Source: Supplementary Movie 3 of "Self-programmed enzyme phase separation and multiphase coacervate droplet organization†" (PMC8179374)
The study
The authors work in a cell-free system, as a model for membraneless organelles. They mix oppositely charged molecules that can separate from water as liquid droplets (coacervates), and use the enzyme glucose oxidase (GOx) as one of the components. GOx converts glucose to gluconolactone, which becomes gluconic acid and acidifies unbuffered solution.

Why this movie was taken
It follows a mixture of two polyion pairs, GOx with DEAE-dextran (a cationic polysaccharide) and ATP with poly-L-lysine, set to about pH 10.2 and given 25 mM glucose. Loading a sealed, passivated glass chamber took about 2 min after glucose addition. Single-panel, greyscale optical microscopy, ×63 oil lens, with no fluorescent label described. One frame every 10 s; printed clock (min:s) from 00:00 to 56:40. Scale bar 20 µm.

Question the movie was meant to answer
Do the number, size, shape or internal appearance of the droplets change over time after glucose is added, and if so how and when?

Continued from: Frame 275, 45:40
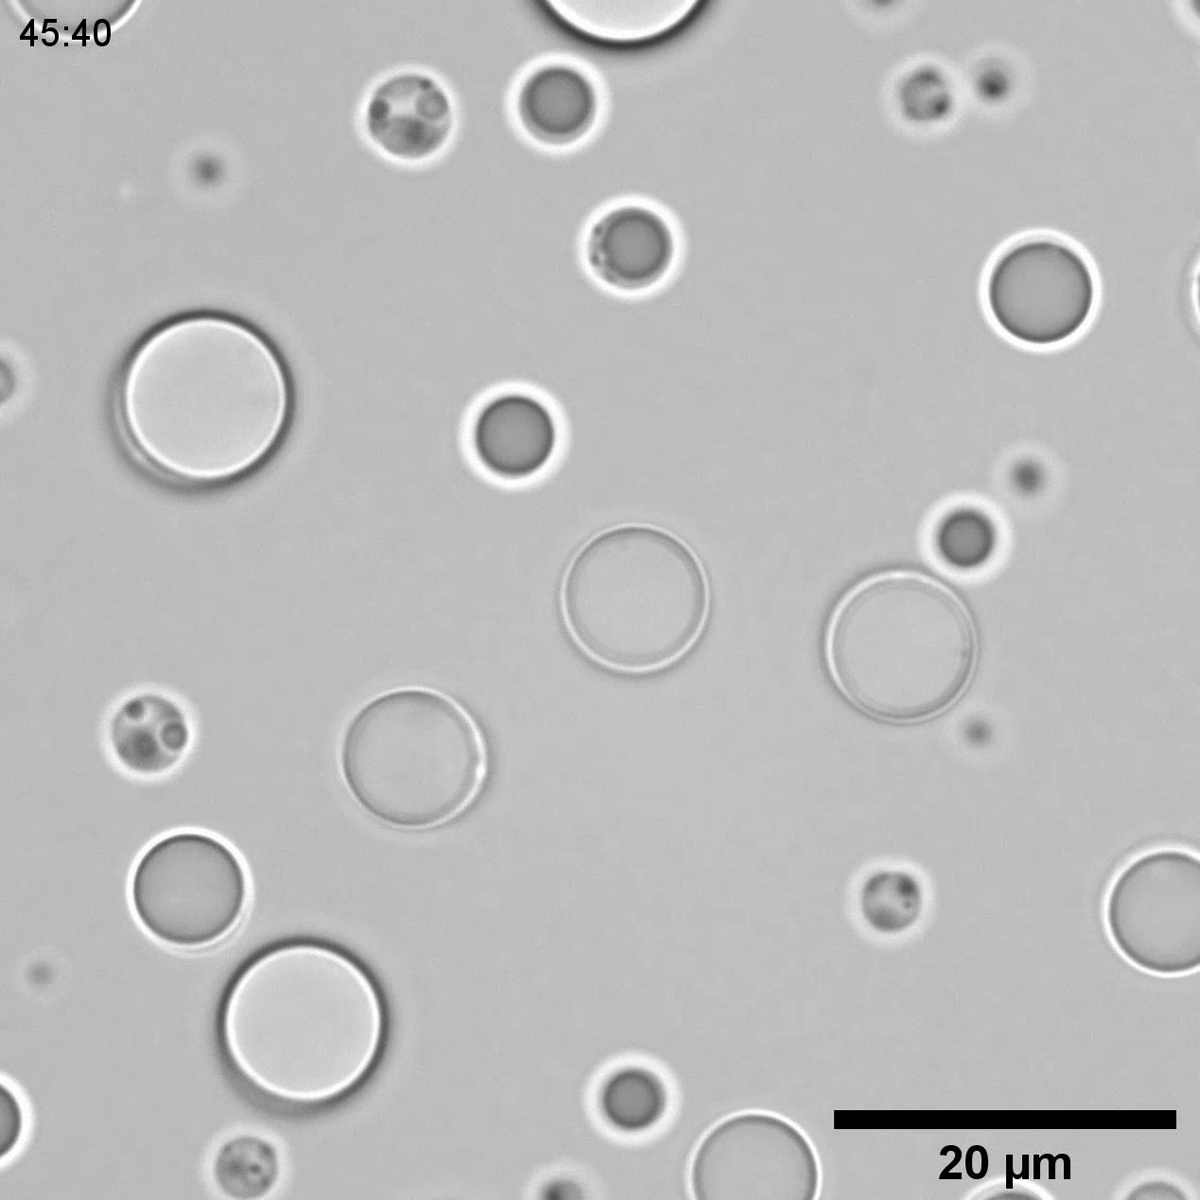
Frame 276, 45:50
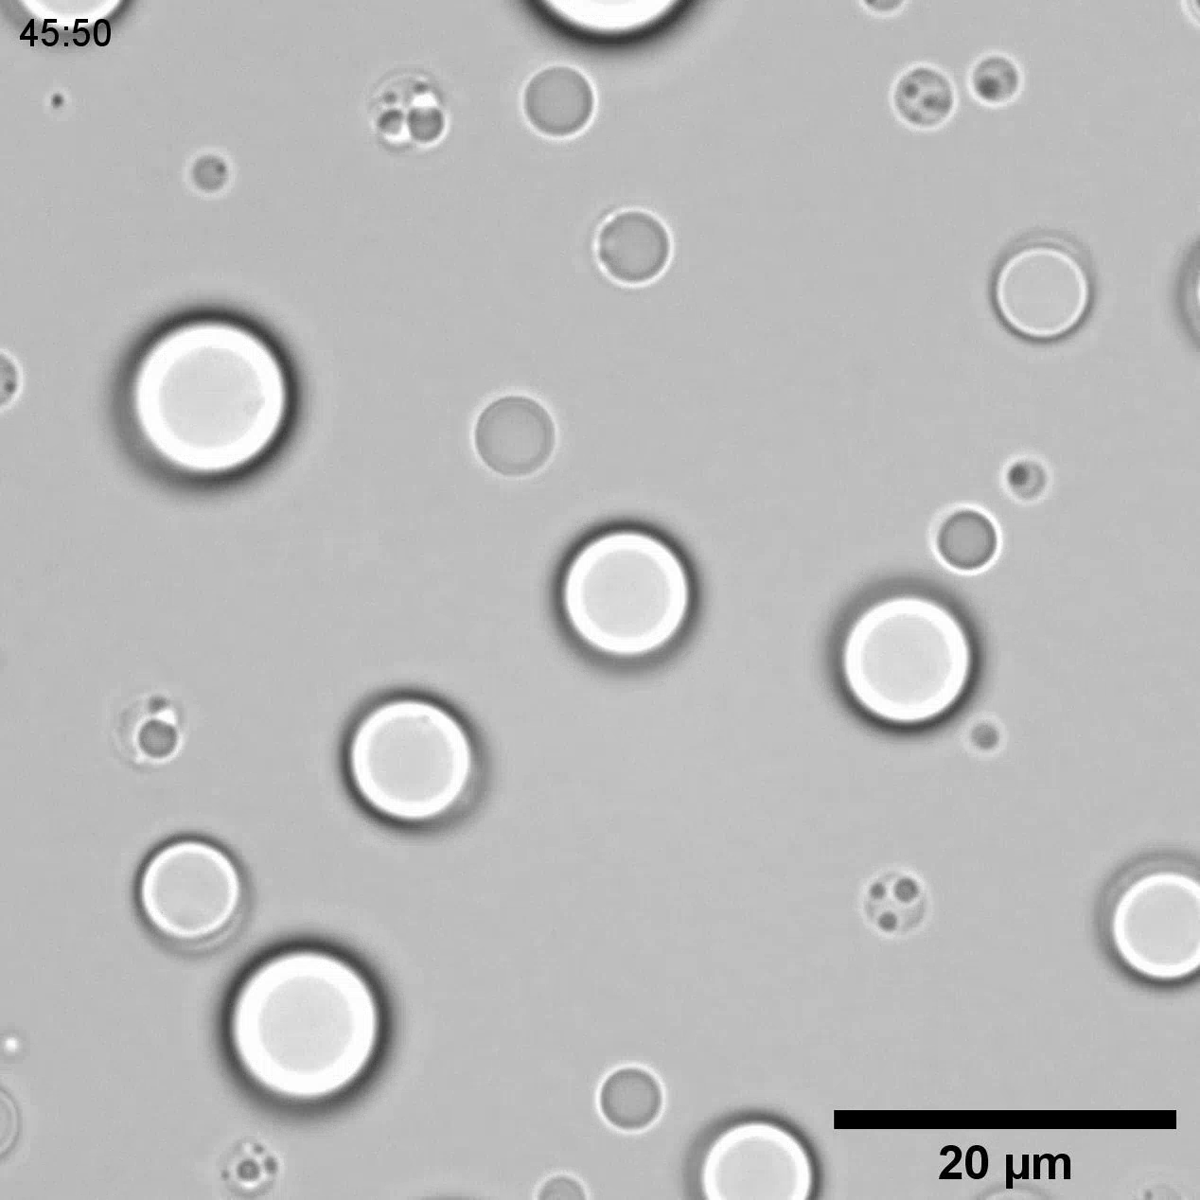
The two-liquid system shows no resolved fusion or dissolution in these 10 s. Large droplets turn bright-centred while small ones sharpen, a height-dependent focus shift like the one at 25:10 rather than a sudden pH response.

The new plane supports the same architecture. The compartmented droplets' outlines nearly vanish while their dense inclusions stay distinct, so the pale matrix is probably more dilute and closer in refractive index to the surrounding solution. The lower-right compartmented droplet holds at least three separate inclusions, and small bodies that looked like simple blurred spots, such as the one just above the large right-hand droplet, also contain a dark inclusion. Internal sorting therefore remains incomplete even in small droplets.

The newly fused droplet keeps its pale crescent on the right, now faint, so the captured shell liquid still wets its new host. Pale crescents point in different directions on other dense droplets, which favours real wetting layers over a uniform optical offset.

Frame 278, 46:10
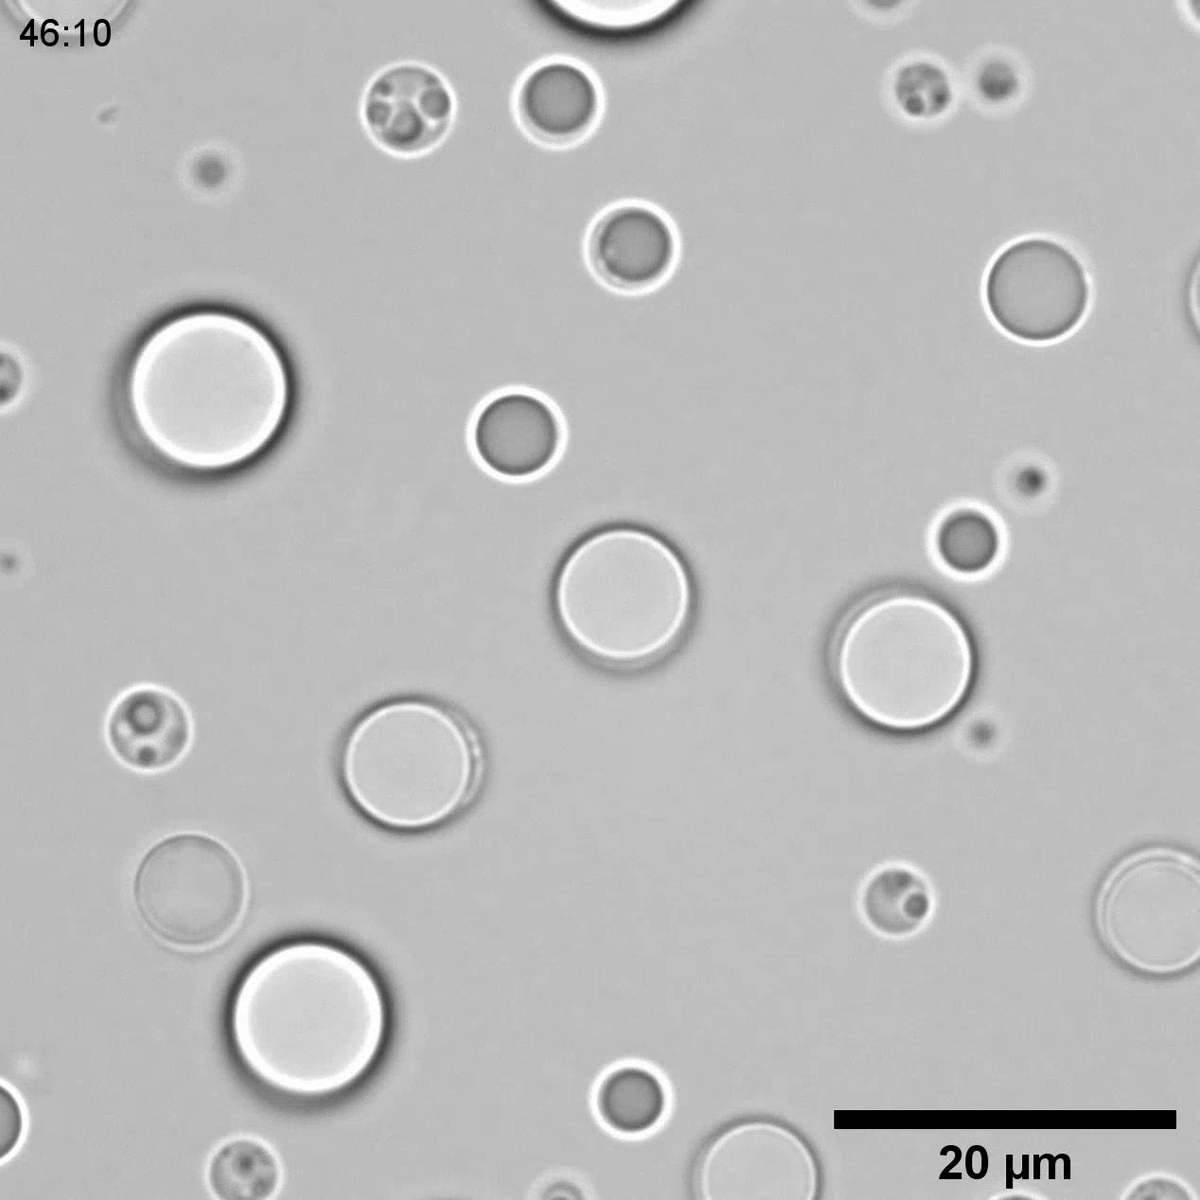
The two liquids keep rearranging within their droplets, with no fusion between large droplets and no dissolution in these 20 s. The focus drifts back, and the compartmented droplets regain complete outlines at their earlier sizes, about 5.5 µm for the upper one and 4.9 µm for the left one. Their pale matrix was therefore intact at 45:50, only poorly contrasted.

The newly fused droplet's pale crescent now stands out at its right side, having been toward the lower right, and holds tiny bright-looking bodies by 46:00. These are probably small dense inclusions carried over from the core–shell partner. If so, the core merged with its new host in one step while the inclusions stayed trapped in the pale liquid, as expected if a film still separates them from the dense phase.

The upper compartmented droplet's inclusions change arrangement within 10 s. The lower-right one shows one sharp inclusion where three were clear, but rotation and focus explain this as well as internal fusion.

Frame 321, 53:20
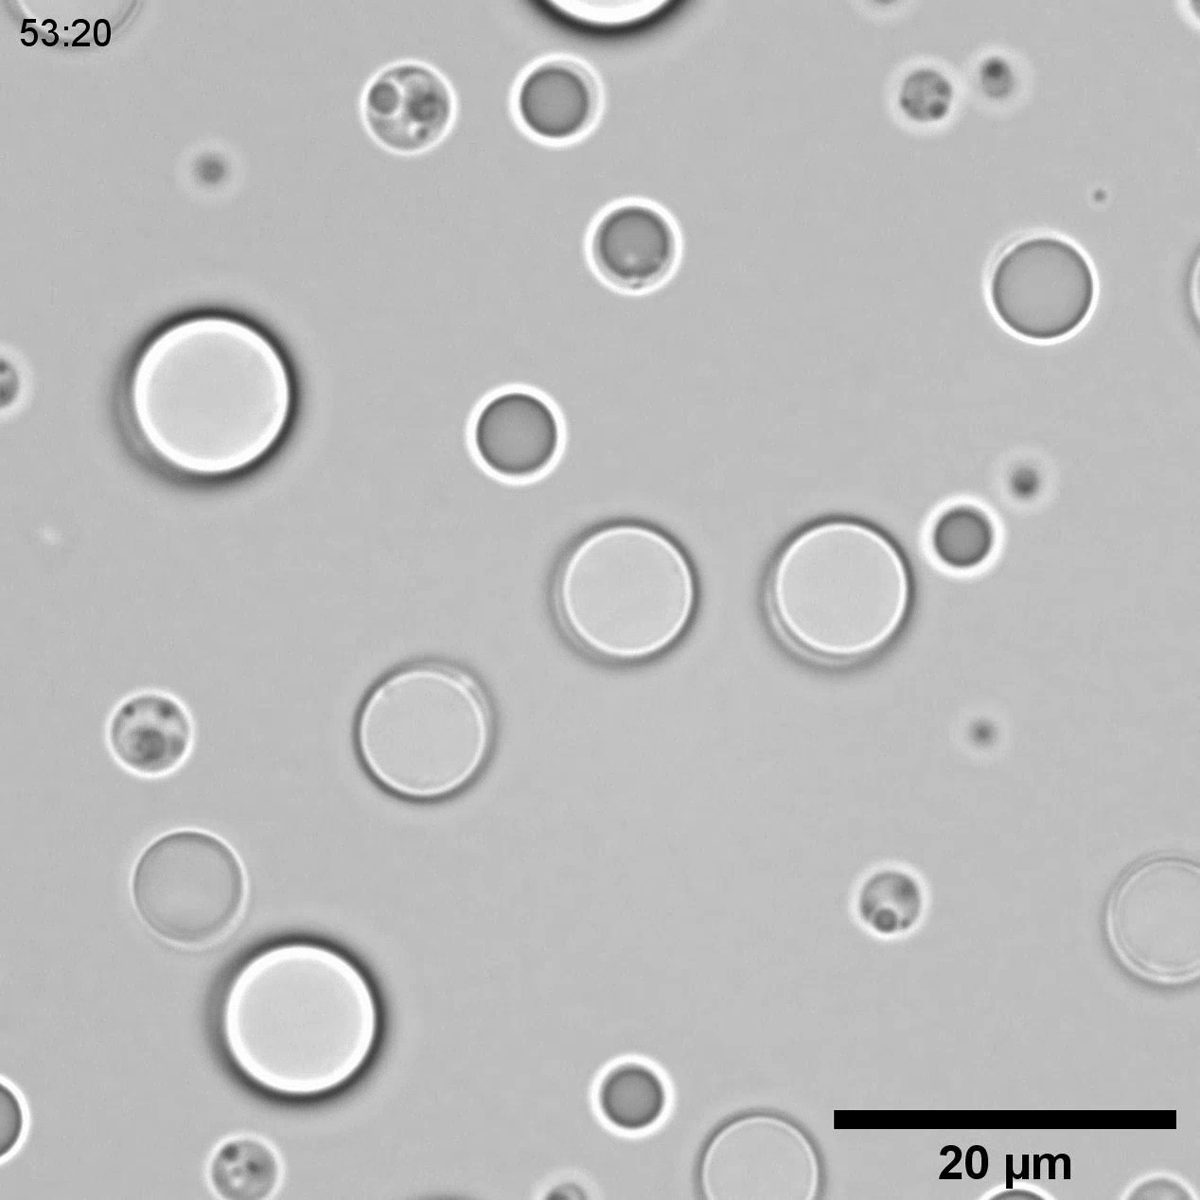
The system has nearly stopped coarsening: each droplet stays liquid inside, and droplets still drift, but none are seen to merge. Both the large dense droplets and the compartmented ones keep their sizes over these seven minutes, so neither dissolution nor renewed condensation is evident. Any acid still being made is not moving the mixture across another visible phase boundary.

The large right-hand droplet drifts about 6 µm toward the central one, mostly after 49:40. It passes its small dense neighbour, appearing to touch it around 51:00–52:00, without fusing, so a near approach is again not enough; a height difference or an undrained film could explain that.

Pale liquid keeps sliding over the dense surfaces. On the recently fused droplet, the crescent moves from the right to the lower right, then to the upper right, still carrying small bodies, probably the trapped inclusions. The right-hand droplet's crescent swings from upper left to lower left. The left, upper and lower-right compartmented droplets reshuffle their inclusions, but several remain separate, so internal sorting is still incomplete.

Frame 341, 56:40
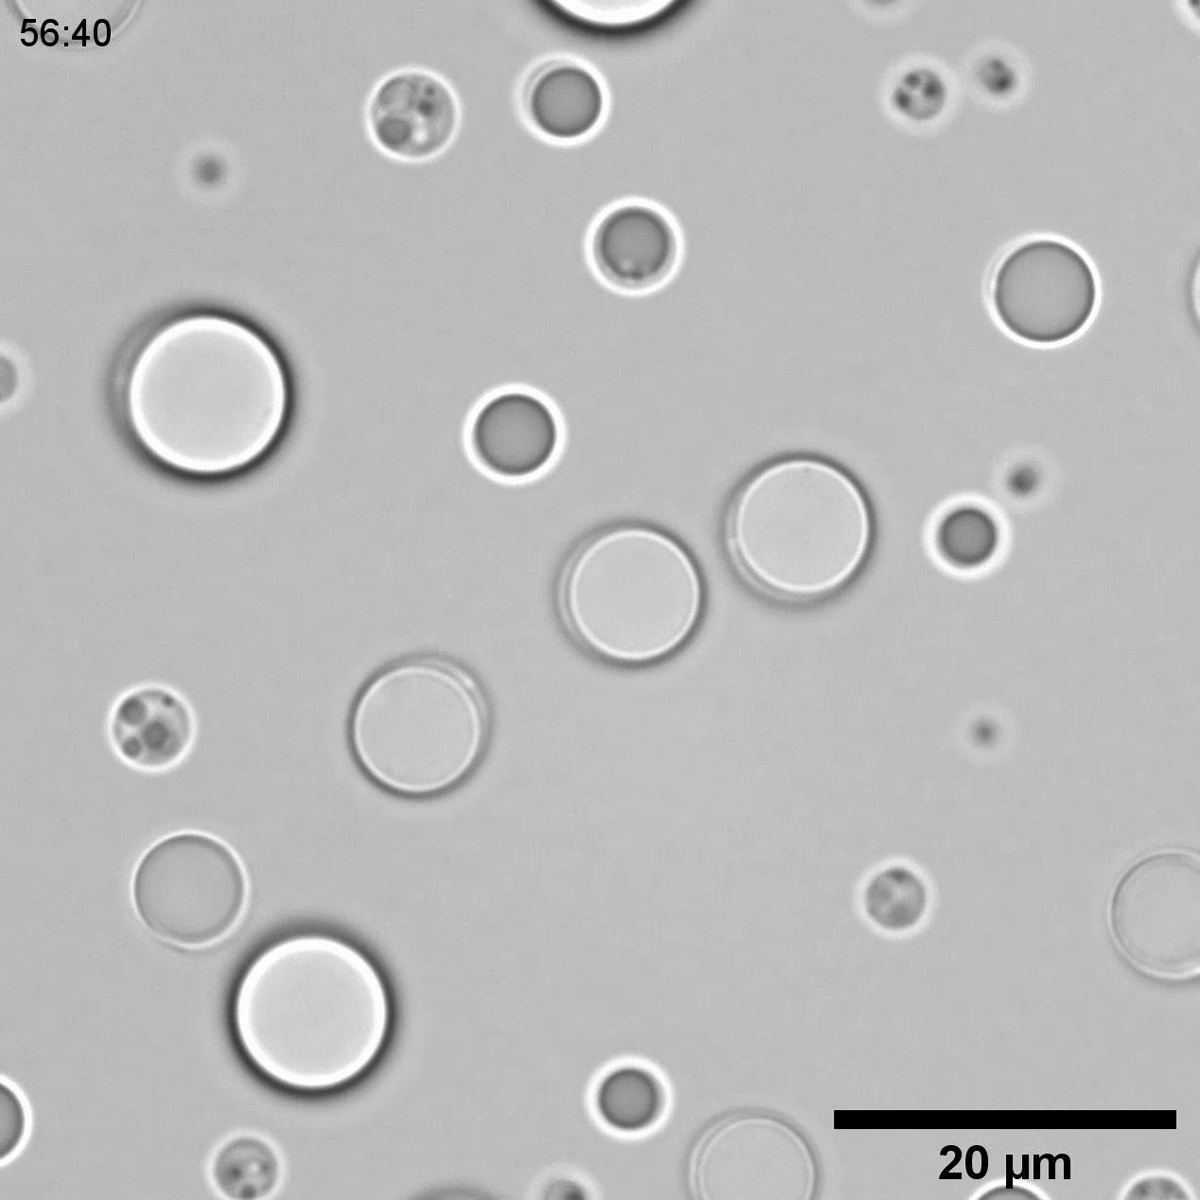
The system ends the recording as a slowly coarsening two-liquid mixture, with no fusion or dissolution of large dense droplets in these last minutes and no measurable change in their diameters. The material remains fluid and droplets still approach each other, so rare encounters probably set the pace. The large right-hand droplet drifts about 4 µm, roughly halving its gap to the central one to about 2 µm, but they do not touch.

Pale liquid still slides over its dense hosts. The core–shell droplet near the top turns its thick side from right to upper left, and the crescent on the large left droplet moves from lower left to upper left. Compartmented droplets keep reshuffling separate inclusions, so internal sorting is unfinished.

Over the hour, a second liquid appeared from about 05:20 and droplets became more numerous until about 10:00, then fewer and larger by fusion and capture. The second liquid is probably GOx/DEAE-dextran around ATP/poly-L-lysine cores, and it outlasts this recording. Acidification remains the likely driver, but pH was never measured here.

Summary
This cell-free system forms liquid droplets from oppositely charged polymers. GOx could change their attractions by acidifying the solution: protonation recharges the polycation amines, while too much acid would weaken GOx's own pairing. At 00:00, mostly uniform spheres already exist, most simply ATP/poly-L-lysine, because GOx and DEAE-dextran alone stay clear at this time in a companion movie. They fuse and round within one or two 10-s frames, showing that they are liquid, and isolated ones also widen slowly for about 12 min. From about 05:20, small droplets with dark bodies in a paler liquid appear, so a second, immiscible liquid, probably GOx/DEAE-dextran, has become visible. By 11:30 the pale liquid is seen spreading over a dense droplet, and by 17:40 shells and crescents are common, probably because wetting lowers interfacial energy. It captures small neighbours (21:10, 35:30), while dense droplets still fuse (25:30). At 45:30 a core–shell droplet joins a dense one: the cores merge and the pale liquid remains as a crescent. Fusion then nearly stops, probably because encounters are rare, but liquids still move inside droplets at 56:40. No general dissolution is visible. Acid-driven recharging is a plausible cause of the second phase, not a measured one.

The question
Largely answered for what changes, and partly for why. The number of droplets first rises, from roughly 50 in view at the start to about 65 near 10:00 as small compartmented ones appear, then falls to about 37 by the end, counting those cut by the edges; drift and focus affect the count. Large droplets grow mainly by fusion, but isolated ones also widen without visible mergers, the central one from about 7.1 to 8.0 µm by 12:40. Droplets stay round, but internal appearance changes from mostly uniform (00:00) to compartmented from about 05:20 and core–shell from about 11:30, well established at 17:40, 26:10 and 44:40. Bright interiors of large droplets reflect focus. This movie alone cannot show that glucose or pH caused this, but the companion movies support a glucose dose effect. With 100 mM glucose in the same mixture, pale lobes are present at 00:00 and shells are gone by about 31 min; with 25 mM glucose, GOx/DEAE-dextran droplets alone appear at about 06:30 and vanish by about 41 min. The persistent shells here fit the 25 mM mixture. Glucose-free controls, pH readings and labels are still missing, as are the first 2 min.

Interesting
First, dense inclusions stay separate for many minutes inside pale liquid, and one large pair waited about 15 min side by side before fusing, yet a whole core joined its host within about 10 s of visible contact. Slow drainage of a film could preserve compartments. I am fairly confident of the persistence, less of the mechanism; two-colour confocal imaging and viscosity measurements would test it.

Second, shells and crescents keep moving around dense droplets of steady size. This could be passive rotation, or flow driven by GOx making uneven interfacial tension. The movement is clear; its cause is unknown. Tracking it with inactive GOx, without glucose and with tracer beads would separate these.

Third, the pale phase outlives the recording here, although the same pair alone, with less enzyme, dissolves under the same glucose. ATP and poly-L-lysine may buffer the acid, or their droplets may hold the pale phase in place by wetting. The contrast is clear, but the two mixtures also differ in concentration. A pH dye and a mixture with the buffering of ATP/poly-L-lysine but no dense droplets would tell.

